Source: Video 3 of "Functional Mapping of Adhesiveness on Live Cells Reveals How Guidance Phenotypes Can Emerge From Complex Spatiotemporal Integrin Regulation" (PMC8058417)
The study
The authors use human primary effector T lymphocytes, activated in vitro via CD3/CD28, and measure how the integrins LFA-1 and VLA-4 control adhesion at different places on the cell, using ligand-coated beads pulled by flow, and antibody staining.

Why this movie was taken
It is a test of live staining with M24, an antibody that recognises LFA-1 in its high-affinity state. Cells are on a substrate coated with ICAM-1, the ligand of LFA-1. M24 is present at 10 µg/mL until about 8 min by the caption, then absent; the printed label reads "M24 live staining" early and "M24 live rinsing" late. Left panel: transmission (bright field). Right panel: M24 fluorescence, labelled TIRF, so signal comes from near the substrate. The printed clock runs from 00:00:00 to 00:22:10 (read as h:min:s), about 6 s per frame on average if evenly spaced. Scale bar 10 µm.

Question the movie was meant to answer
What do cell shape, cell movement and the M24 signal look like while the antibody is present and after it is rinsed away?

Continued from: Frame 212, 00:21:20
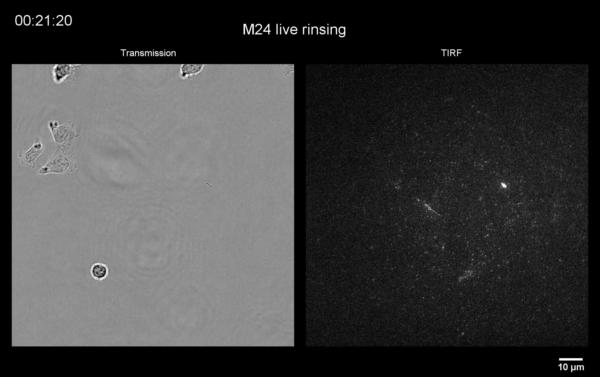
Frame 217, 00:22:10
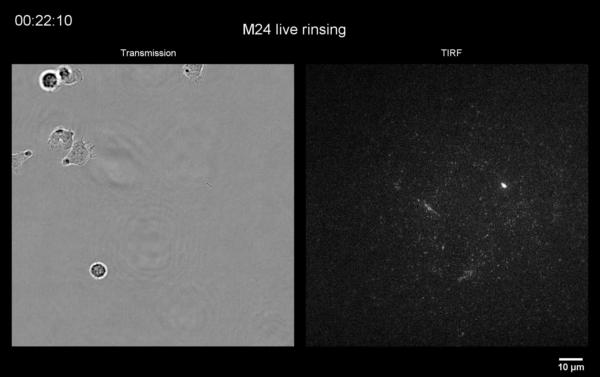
The T cells go on crawling and reorienting at the end of the rinse with no M24 footprint detectable, so they are probably gripping ICAM-1 through LFA-1 that carries no antibody. The cells still crawling all lie near the dimly lit margin, so a faint footprint would be missed. In the left-hand trio, the lowest cell advances its sheet, drawing its uropod along by about 9 µm in 50 s, and its front meets the upper cell by 22:00. That upper cell had stretched into a point; it then withdraws it and rounds into a curved sheet. Contact may have favoured this, but the retraction began before they touched. The third cell crawls out past the border.

A round cell arrives at 22:00 and shifts roughly 12 µm in 10 s to a spread neighbour, too fast for crawling, so flow probably carries it; whether it binds is unknown. The lower round cell stays put. The abandoned M24 strip and bright speck barely change, so some label outlasts both the cells and the rinse.

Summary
Effector T cells crawl on ICAM-1 by forming LFA-1 bonds under an advancing sheet and releasing them at the uropod. M24 reports the open, high-affinity form. In the staining sequence, cells first crawled without an M24 footprint, and most weakly attached round cells were lost to flow within 100 s. The haze of free antibody rose only from about 04:20, and M24 then appeared under all eight cells in view by 05:40. It concentrated mostly at rears, which stretched, pinned or left labelled deposits (07:20–13:40).

The rinsing sequence restarts the clock on another field. Free antibody persisted there until about 03:20 and was gone by 04:10. Up to then, cells crawled with bright rear adhesions, abandoned threads and repacked label. More than half of the field's M24 signal was lost in the next four minutes, and by 07:50 most cells crawled without detectable M24. The brightest cell stayed near its patch, then pulled off it by 12:20. From 16:50 to 22:10, cells crawled and repolarised without visible footprints, presumably on unlabelled LFA-1, while abandoned deposits faded slowly.

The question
The movie answers partly. With M24 bound, cells kept crawling: over 50 s they moved about 6 µm/min (median), no slower than the 5 µm/min before label. Their shape changed more: median length rose from about 14 µm before and early in staining to 16.5 µm after 09:00, stayed there while antibody persisted in the second field, and returned to about 14 µm after it cleared. Stretched rears, pinned threads and deposits accompanied this. These numbers come from few cells.

It does not by itself show that M24 caused delayed release. The pre-label minutes are a short control under flow, the sequences show different fields, and retraction fibres also occurred without visible label (to 17:20). A companion movie has a proper control: without M24 cells moved off their adhesion area, about 14% of it still occupied after 2 min, while with M24 about 47% was, with long adherent rears. That supports M24 holding the rear, more strongly than seen here, perhaps because exposure differed. The haze, not the stated 8 min or the caption, dates the antibody: from 04:20 of staining to about 04:00 of rinsing. Dissociation, abandonment and bleaching remain incompletely separated, though bleaching alone is too slow.

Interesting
First, cells shed M24-labelled material from their rears (staining 09:00, rinsing 01:00, 12:20). Deposition is clear; whether it is intact membrane or torn-off integrin is not. T cells that cannot dismantle LFA-1 adhesions leave similar trails [PMC2994845], so M24 may act by blocking the same step. A membrane dye plus a non-blocking LFA-1 Fab, with and without M24, would test it.

Second, one cell cycled label between compact ridges and a whole-sheet footprint (rinsing 02:30–04:10). Free M24 was present for most of this, and total signal nearly doubled during spreading, so reuse of label is shown only weakly there. It is better supported at 03:20–04:00, when the total held steady while the pattern condensed. Single-molecule tracking with interference imaging of membrane height, plus myosin inhibition, could separate packing, binding and lifting.

Third, neighbouring cells differed strongly in label: the brightest stayed put until about 08:30 of rinsing. Open LFA-1 may vary between cells and set rear release, but the nearly unlabelled newcomers entered at dimly lit margins or after the antibody had gone, so confidence is low. Measuring total and open LFA-1 per cell alongside tracking, at graded M24 doses and even illumination, would help.

